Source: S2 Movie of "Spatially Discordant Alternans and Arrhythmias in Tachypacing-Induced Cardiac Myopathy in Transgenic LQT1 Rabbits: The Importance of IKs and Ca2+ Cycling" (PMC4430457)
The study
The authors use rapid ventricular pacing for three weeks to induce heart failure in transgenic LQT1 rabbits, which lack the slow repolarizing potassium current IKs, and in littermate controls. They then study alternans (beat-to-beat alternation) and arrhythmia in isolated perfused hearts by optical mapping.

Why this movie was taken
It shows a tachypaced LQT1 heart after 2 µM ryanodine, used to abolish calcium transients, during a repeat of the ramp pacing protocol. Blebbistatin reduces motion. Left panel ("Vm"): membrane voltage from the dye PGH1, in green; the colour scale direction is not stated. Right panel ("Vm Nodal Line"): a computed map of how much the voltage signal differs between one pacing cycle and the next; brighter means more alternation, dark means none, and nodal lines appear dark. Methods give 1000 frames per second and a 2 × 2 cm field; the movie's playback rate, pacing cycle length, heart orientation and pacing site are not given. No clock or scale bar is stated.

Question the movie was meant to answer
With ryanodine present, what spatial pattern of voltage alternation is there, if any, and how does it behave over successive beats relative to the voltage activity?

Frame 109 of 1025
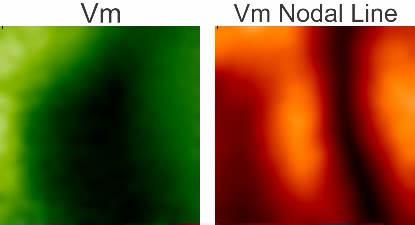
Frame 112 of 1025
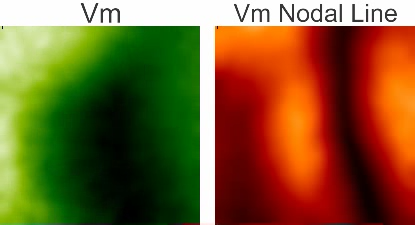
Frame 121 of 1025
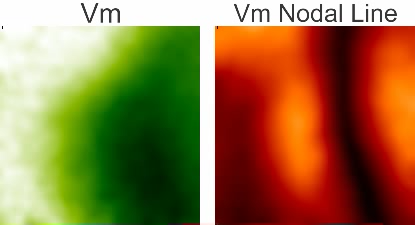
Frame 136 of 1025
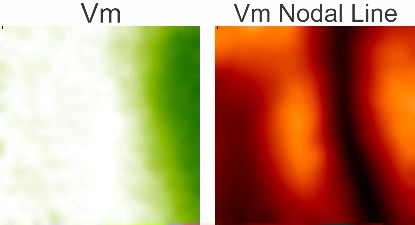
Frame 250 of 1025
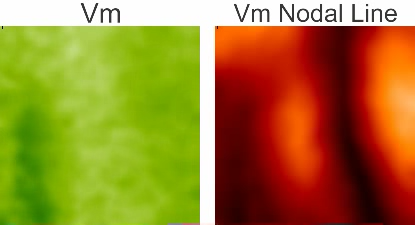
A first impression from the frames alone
Local conduction nearly blocks at the far territory on alternate beats, and the pocket is then excited late from its borders. Seen: when the paced wave reaches far cells still on the tail of their long action potential, the front stalls (136-147). A pocket stays low beside fully depolarized muscle (176) and is filled only by 205. The same happens two beats later: stall at 676, deep pocket at 702, filled by 731. At 176 and 702 the pocket's darkest part is away from the leading corner, at the field border, so excitation also closes in from the leading-corner side and not only from the stalled front. On the two intervening beats the same muscle is excited promptly. Established: conduction block at a nodal gradient is how discordant alternans can start reentry. Inference: the tissue is close to unidirectional block every second beat, and a detour (around the field border or through deeper layers) rescues it. This occurs with ryanodine present, so large calcium transients may not be needed for the substrate.

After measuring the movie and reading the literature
Every second wave stalls; one patch fires late
In one failing rabbit heart treated with ryanodine, two of four paced waves stopped short of a patch of muscle at the edge of the view, and about 40 ms later that patch was excited by a wave that appeared first at the camera's border instead of continuing across from the stalled front.

The weakest point first: the path by which the late patch is excited cannot be tested, because it lies outside the camera's view, and the reversed direction is less firm than the block.

The block is firm. The movie holds four paced beats. On two the wave crosses the field smoothly in 32-38 ms. On the other two it runs for about 30 ms, then stops along a sharp line near the right border, leaving an upper-right pocket of 6-7% of the field. Large jumps in activation time number 39 and 38 on blocked beats and none on prompt beats. Beyond the line there is only a small bump that fades with distance. The pocket is still about 35% depolarized when blocked beats arrive and below 10% when prompt ones do. Incomplete recovery after a long action potential is the natural reading; the ionic cause is untested.

About 40 ms later the pocket fires. In its upper part the rise is as sharp as normal, though half the height. On both blocked beats the earliest strongly rising points are at the right border, rows 3-6. On prompt beats the same bins are crossed rightward. Among strong rises the leftward component is small (-0.30 and -0.23 frames per bin) and vanishes in one of two beats at the strictest threshold. A blur-only control reproduces roughly a third of the delay seen near the line. So entry from the border is supported; a fast wave running all the way back to the line is not established. The first reader's dark-border cue was wrong: that spot only marks where the early bump was weakest.

Rivals remain: re-excitation just beyond the border, stepped conduction across the line, and depth averaging.

In the other movie, before ryanodine, alternate beats also have delayed regions, large on 4 of 7, and in 4 of 7 these are entered from above; leftward activation occurs in 0 of 7. Alternate-beat delay is thus not special to ryanodine.

The paper plots the effect without describing it. Fig 7B trace b shows the double rise on 3 of 3 short beats; the text says only that nodal lines follow activation and indicate abnormal conduction. The nearest paper opened describes a wave encircling and re-entering a blocked site in guinea pig hearts, going to fibrillation. What is left as new is the repeating form, with ryanodine, without reentry in this recording, in one heart. Fig 7B's calcium trace still alternates weakly, so calcium is not ruled out.

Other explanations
1. Re-excitation or early afterdepolarization in or just beyond the pocket, no detour (about 13%). For: no IKs, long action potentials, high takeoff level. Against: sharp upper-pocket upstroke, border-first order, only after a stall (2 of 2). Not excluded without the region outside.
2. Stepped delayed conduction across the line (about 10%). For: the reversal is weak among strong rises. Against: it predicts earliest firing beside the line; the earliest strong bins are at the border, about 7 bins away, in 2 of 2.
3. Depth averaging, with surface block and deeper conduction breaking through (about 9%). Overlaps with an intramural detour; explains half-height rise and high takeoff. Not testable here.
4. Display, blur or motion artefact for the whole event (about 3%). Against: the same pixels are smooth on 2 of 2 prompt beats and the authors' trace b has the double rise on 3 of 3 short beats. Blur does produce part of the apparent reversed delay (roughly a third).

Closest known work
Nearest: PMC9981424 (opened, text only): guinea pig hearts with E-4031. Same: discordant alternans, local block, wavefront encircles the site and re-enters it after a delay. Differs: IKr block, no ryanodine reported in the passages read, 145 ms pacing, goes to fibrillation. Left as new: the block recurs on alternate beats (2 of 2 here, plus a third short beat in Fig 7B) without reentry in the recording, with ryanodine, in an IKs-lacking failing heart.
PMC3630331 (opened at passages): pseudo- or Gaskell alternans beside 2:1 regions; nodal motion alone does not identify a mechanism. Here every beat eventually excites the pocket.
PMC6516663 (opened at passages): rabbit, unidirectional block at large alternans before VF; verapamil.
PMC5655020 and PMC6933003, opened at passages: rabbit discordant alternans; no such late activation in the passages read.
PMC6291170: search abstract only; simulations.
PMC4430457: source, Fig 5B, one block-and-rotation event.

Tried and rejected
Compression, repeats and saturation: no identical kept frames, about 2% of values near each limit. Upstroke counting separated blocked from prompt beats on the right, but left-edge counts are noise. Reversed speed of 0.4-0.55 m/s from my first report is withdrawn: it used weak rises and shrinks on strong ones. 'The line fires last' and the lower-right entry are withdrawn. A blur-only control produced part of the leftward delay. A pivot up the visible border from the lower corner was rejected, as rows 3-6 precede rows 16-20. Leftward activation in S1: looked for, 0 of 7. The first reader's 'darkest at the border' cue was rejected.

